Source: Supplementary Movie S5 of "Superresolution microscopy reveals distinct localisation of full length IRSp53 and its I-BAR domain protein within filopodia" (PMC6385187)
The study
The authors use superresolution and live-cell microscopy to compare the thin membrane protrusions made by cells expressing the full-length protein IRSp53 with those made by cells expressing only its membrane-binding I-BAR domain, and how each relates to F-actin.

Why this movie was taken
It is part of a live-cell test of actin dependence. It shows a neurite of a mouse neuroblastoma N1E-115 cell co-expressing mRFP-IRSp53 (not shown) and GFP-actin. Only the GFP-actin signal is displayed, as an intensity heat map (dark/blue low, through warmer colours to white high). Cytochalasin D (2 mM), an actin-depolymerising drug, was added 7 min after imaging began. Single panel; one image every 30 s for 12 min; the printed clock runs from 00:00 to 12:00 (min:s). The scale bar in the frames is labelled 10 µm, although the legend says 5 µm. The figure legend says confocal, the movie legend wide-field. The thin protrusions from the neurite are called filopodia in the paper.

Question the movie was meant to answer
How do the filopodia of an IRSp53-expressing cell behave before and after cytochalasin D is added, and does anything change?

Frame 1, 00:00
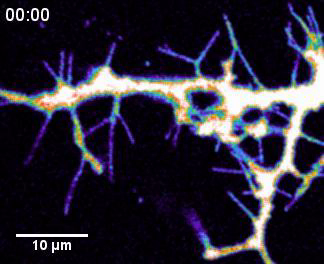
This N1E-115 neurite is studded with actin-containing filopodia before any drug, as expected for a cell overexpressing IRSp53. From other work, the I-BAR domain of IRSp53 binds phosphoinositide-rich membrane and curves it outward, while its SH3 domain recruits actin regulators such as Mena/VASP, Eps8 and N-WASP under Cdc42 control. Filaments then elongate at barbed ends facing the filopodial tip as retrograde flow draws the bundle back, so length depends on the balance between the two.

GFP-actin fills the shaft and its thicker branches to display saturation, probably because their volume holds much monomer as well as filaments, so losses there could be hidden. The filopodia give a weaker signal because each is so thin, but actin runs along most of their length. Many are straight and several micrometres long; some fork, and beneath the shaft branches and bridges enclose small cell-free gaps.

Cytochalasin D, due at 07:00, caps barbed ends and blocks subunit addition. If these filopodia need continued polymerisation, they should stall, shorten or lose actin; if membrane bending by IRSp53 suffices, they could persist. A single frame cannot show which are moving, so the first seven minutes serve as the baseline.

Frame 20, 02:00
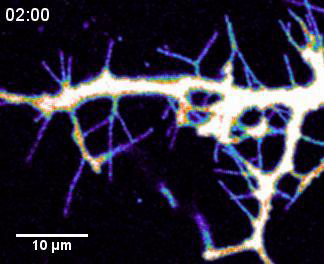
Before the drug, filopodia turn over unevenly: a minority start or extend while many hold their length. On the lower branch, a stub next to a diagonal filopodium lengthens by over 1 µm in the first 30 s and meets it, leaving a lasting bridge. The diagonal filopodium itself gains about 2 µm over the two minutes, by the frame's scale bar. In the triangular group above the shaft, a new filopodium starts as a nub at 00:30 and by 02:00 has grown 2–3 µm along its long neighbour. Rates of roughly 1–2.5 µm/min suit barbed-end polymerisation at tips, with actin following the protrusion. A filopodium beneath the upper-right branch comes free of that branch at its tip and swings sideways without much shortening. The three left-hand filopodia and the Y-shaped one barely change, perhaps because assembly balances retrograde flow or because they are stably bundled or attached.

The roughly 9 µm process at the left branch tip sharpens from haze mostly within 30 s, too fast for ordinary growth. It and the isolated segment nearby are probably processes settling into focus, so they should not be counted as assembly.

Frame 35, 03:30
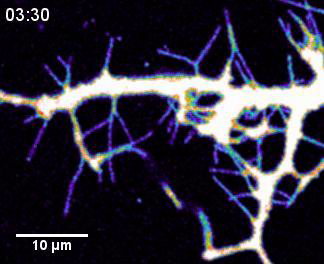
The neurite is still starting and lengthening filopodia, so its actin machinery is clearly active before the drug. Beneath the swollen part of the shaft, one filopodium grows from nothing at 02:00, through a nub at 02:30, to about 2 µm. A filopodium at the tip of the hanging left branch and the short stub near the left end each extend about 1–1.5 µm, and one arm of the Y-shaped filopodium gains roughly 1 µm. These rates, about 0.7–1.4 µm/min, suit tip polymerisation outpacing retrograde flow.

The Y and the left-hand trio were therefore only pausing earlier. In the trio, two neighbours now share a stem, perhaps by lateral zippering.

Actin also fills part of one shaft gap, and short protrusions enter another. Branched Arp2/3 networks could do this, since IRSp53 also binds WAVE in other cells (PMC6351565), but membrane ruffling into focus is possible.

The isolated segment brightens in line with its neighbours, so it probably belongs to one process arching between branches, partly out of focus.

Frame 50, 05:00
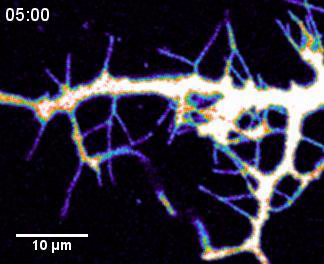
Before the drug, the neurite now also withdraws filopodia. A roughly 4 µm filopodium on the upper right shaft collapses to a stub within 30 s (about 4–5 µm/min) and to a nub soon after; this is fast for retrograde flow alone, so tip detachment or folding may contribute. The left-end stub that grew earlier also disappears. Loss is offset by growth: a new filopodium emerges near the triangular group above the shaft, one arm of the Y gains about 1 µm to approach its neighbour's tip, and on the far side of the lower branch a filopodium curls round to rejoin the branch by 04:00, closing a loop.

The merged pair in the trio becomes a single filopodium, fitting completed zippering, though one tip may have retracted. On the lower branch, a long filopodium swings outward by nearly 20° with its bridge, barely lengthening, so sideways movement needs little net assembly.

Actin clears from much of the right-hand shaft gap by 04:30, indicating transient protrusion. The isolated segment and the branch-tip process drift together, supporting one arching process.

The left shaft falls below saturation, as it did at 01:00 before recovering, so this is probably focus or another reversible change, and later dimming alone cannot prove depolymerisation.

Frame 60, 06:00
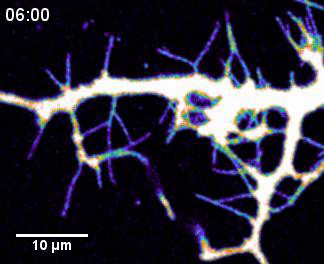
The neurite still supports fresh filopodial assembly a minute before the drug. At the upper-right nub where a filopodium recently collapsed, a new one regrows to roughly 1.5–2 µm, almost all after 05:30. Its newer neighbour, beside the triangular group, lengthens by about 1 µm. Regrowth at the same spot suggests that the site kept its nucleating machinery, possibly IRSp53 clusters with Ena/VASP or formins, although IRSp53 is not shown here. Actin also extends a short process beside the vertical bridge beneath the swollen shaft.

The long bridged filopodium on the lower branch keeps swinging, another 8° or so at nearly constant length, so it pivots at its base as a stiff rod, with its bridge moving along. The left-hand filopodia and most of the others hold their length.

The left shaft returns to saturation, which fits a change in focus or a reversible redistribution of actin.

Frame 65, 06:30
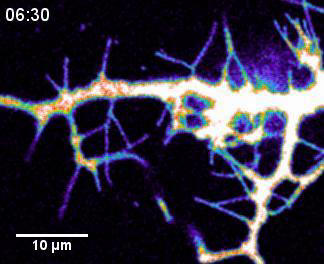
Most filopodia hold their length over this interval, but a diffuse actin signal appears beside the right half of the shaft. It fills the space between the triangular group and the right branch, is brightest against the shaft, and reaches roughly 5–6 µm out; the round gap and the gaps within the swollen shaft also gain weaker haze.

A thin, Arp2/3-driven veil spreading between filopodia is possible, since IRSp53 can promote lamellipodia in other cells. However, covering this distance in 30 s needs over 10 µm/min, fast for polymerisation alone. Membrane already present may instead have settled toward focus, or the swollen shaft may be adding blur. The left shaft drops below saturation again as the whole field jumps by about 0.5 µm, far more than in any earlier interval, which favours a focus contribution.

That jump may also mark handling of the dish to add cytochalasin D: this is the fourteenth image, which a clock starting at 00:30, as in the companion I-BAR movie, would label 07:00. The haze should therefore be neither credited to the drug nor taken as proof of a change before it.

The haze masks the newer filopodium beside the triangular group, so its loss cannot be inferred.

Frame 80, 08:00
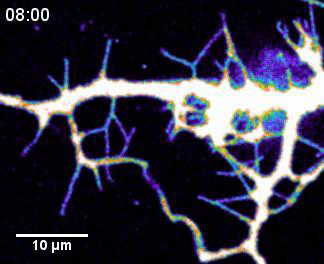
In the first minute after the stated addition of cytochalasin D, most filopodia keep their length and their actin, so there is no general collapse yet. The left-hand filopodia and those on the lower branch persist, and one arm of the Y now meets its neighbour's tip. Two short filopodia beside and beneath the swollen shaft shrink or vanish, but similar losses occurred before the drug. Any inhibition of barbed-end growth may need longer to show, or stable bundles may resist it.

The diffuse actin beside the shaft brightens by 07:00 into a patchy, curled sheet with bright foci. This favours a real ruffle or veil over blur alone. It began before the stated addition but together with the jump of the field, so handling, early drug or a spontaneous ruffle could each have set it off. By 07:30 the sheet has dimmed, leaving weaker actin and small foci. Cytochalasin may have disrupted it, but natural ruffle retraction fits as well. Actin haze meanwhile fills the right-hand shaft gap.

The isolated segment and branch-tip process join into one continuous arch, which supports a single process, probably settling into focus.

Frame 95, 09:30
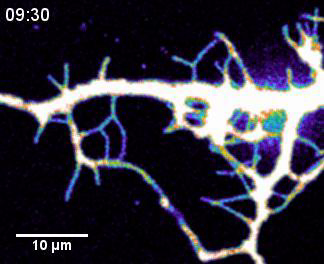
The balance has shifted from mixed turnover to retraction: several filopodia shorten in parallel, and none clearly lengthens at its tip. The tall one on the left shaft loses over 2 µm, almost all between 08:30 and 09:00. The tip of the triangular group, the downward filopodium near the left end, the long one on the hanging left branch and the left arm of the Y above the shaft lose about 2–3 µm each. Beside that branch, two hanging filopodia lose their free ends and become bridges, the outer one bowed and slack. The short pair at the left end and the pair on the right branch largely persist.

The remaining actin stays bright, even brighter in the tall filopodium, so defocus is unlikely. This fits cytochalasin capping barbed ends while retrograde flow continues; in *Aplysia* growth cones the actin network retracts whenever assembly falls below flow (PMC3281045). There is no vehicle control here.

One addition interrupts the losses: by 08:30 a fine actin strand about 3 µm long spans from the left shaft to the hanging branch, perhaps a tether coming into focus rather than growth. The kinked arch straightens, suggesting that tension has taken up its slack, possibly through actomyosin contraction. The ruffle fades unevenly, briefly recovering at 09:00; where it thins, the newer filopodium beside the triangular group is no longer seen. Actin strengthens in the round shaft gap, so loss is not uniform.

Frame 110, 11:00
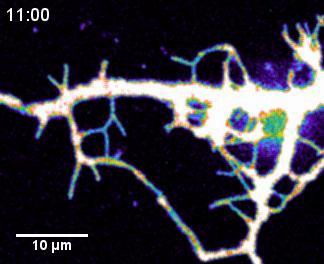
The neurite keeps losing filopodia without visibly replacing them, and established actin bridges now fail too. Beneath the left shaft, the outer of two bridges, already bowed, sharpens into a kink by 10:30 and parts near it by 11:00. Its upper half stays straight and actin-rich, and a dim stub remains below, leaving a gap of about 2 µm. A slack, bending bridge argues against simple pulling apart, so local severing or breakage at the bend fits better than tension or steady tip shortening. A thin membrane tether empty of actin could remain, since membrane is not shown. The fine strand at the left end slides up to the shaft edge and is lost by 10:30.

The triangular group's pointed apex sinks about 1.5 µm, mostly by 10:00, and rounds into an arch; the short filopodium inside it vanishes by 10:30. On the lower branch, two arms of the Y merge toward their base as their shared tip shortens about 1 µm, suggesting zippering plus retraction.

By 11:00 the neurite itself shows an actin-poor segment about 1.5 µm long beside its left swelling, possibly an early constriction.

The left-hand pair keeps its length while its actin brightens, so some bundles resist. Actin strengthens further in the round gap, and brief ring-like foci appear in the fading veil, so cytochalasin is probably redistributing actin rather than simply removing it.

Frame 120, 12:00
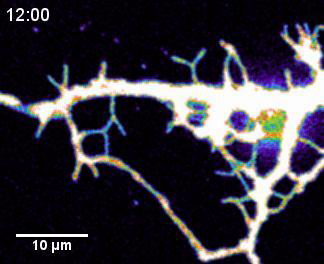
The neurite goes on losing filopodia, and the arch in the triangular group now breaks too. It pulls taut by 11:30, then parts by 12:00, leaving two actin-rich ends about 2.5 µm apart that spring outward, away from the shaft. Straightening followed by recoil fits a strand under tension that severs or detaches better than tip disassembly. The dim lower stub of the earlier bridge vanishes by 11:30, while its upper half keeps its length.

The long filopodium on the hanging left branch halves from about 5 to 2.5 µm over the minute, after holding steady for two minutes, and its remnant brightens. Its bundle is probably being drawn back, and perhaps compacted, while cytochalasin blocks tip assembly. The downward filopodium near the left end, by contrast, barely changes. The lower-branch Y loses about 1.5–2 µm, mostly by 11:30, as its fork slides inward.

The actin-poor segment of the neurite beside the left swelling dims further, to below anything seen there before the drug, so the shaft itself may be constricting. The long arch straightens and gains actin, a bright focus forms in the round gap, and the veil's foci disperse. The left-hand pair still persists.

Five minutes of drug thus favours retraction without visible regrowth, consistent with actin dependence, though survivors suggest differing bundle stability.

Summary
IRSp53 is known to bend membrane outward and recruit actin regulators. Filopodial length should then reflect tip polymerisation against retrograde flow, although neither was measured here. Before the drug, actin-containing filopodia turn over unevenly. Some start or extend at roughly 0.7–2.5 µm/min (00:00–03:30), one collapses by 05:00 and regrows at the same site by 06:00, others swing, merge or hold their length. A diffuse actin veil appears at 06:30 together with a jump of the whole field. The jump may mark the drug's addition (stated as 7 min), so the veil's cause is open.

During the next minute (07:00–08:00), most filopodia persist. By 09:30 several have shortened in parallel, including the tall one on the left shaft and the triangular group's tip. Bridges then part, one beneath the left shaft by 11:00 and the triangular group's arch by 12:00, while the filopodia on the hanging left branch shrink to bright stubs and the neurite shows an actin-poor segment near its left swelling. The left-hand trio, already merged to two before the drug, loses less than 1 µm, and that by 09:00. This pattern fits blocked tip assembly with continued rearward pulling, leaving resistant bundles behind.

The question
Yes, the filopodia change: before the drug they extend, retract and regrow; afterwards they mostly shorten and are not visibly replaced. Frames 00:00–06:00 show the mixed baseline, 08:00 the lag, and 09:30–12:00 the retraction. They do not all disappear within five minutes.

The movie shows the change clearly but answers its cause only partly. This is one neurite without a vehicle control, the 2 mM dose is very high, and focus varies. If the legend's 5 µm scale bar is right, all lengths and rates halve. In the companion movie of an I-BAR cell given the same drug, a clear side protrusion keeps its length, although a long diffuse one shortens, so that is a comparison rather than a control. Retraction supports a need for dynamic actin in extending and maintaining many filopodia. With IRSp53 and membrane not displayed, it cannot show whether IRSp53 stays in the stubs or actin-free membrane tubes remain; in melanoma cells, I-BAR filopodia can lose their actin and stay for a while (PMC2682576).

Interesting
First, filopodia brighten after the drug whether or not they shorten: the tall left one and those on the hanging left branch do so as they retract, but the left-hand pair also gains actin after 09:00 at constant length. Compaction of retracting bundles therefore cannot be the whole explanation; actin redistributed into surviving filopodia, or thickening, is possible. The brightening and the shortening are secure, the mechanism is not. A volume dye with GFP-actin, or photobleached marks on bundles, would test it.

Second, bridges part abruptly, but not all in the same way. The triangular group's arch pulls taut and its ends spring outward (11:30–12:00), suggesting tension on a weakened bundle; the bridge beneath the left shaft was bowed and kinked before it broke (08:30–11:00), suggesting severing at a bend. I am moderately confident. Blebbistatin before cytochalasin should prevent the taut breakage if myosin II pulls; laser cutting would reveal recoil, and a membrane marker would show whether tethers remain.

Third, actin accumulates in the round shaft gap, strongly from 09:30, while filopodia shrink. Haze there began at 06:30, at the uncertain moment of addition, so a ruffle, drug-induced aggregation and out-of-focus signal all remain possible; confidence in a drug effect is low. Volumetric imaging with a membrane marker, vehicle controls and Arp2/3 inhibition would help separate them.

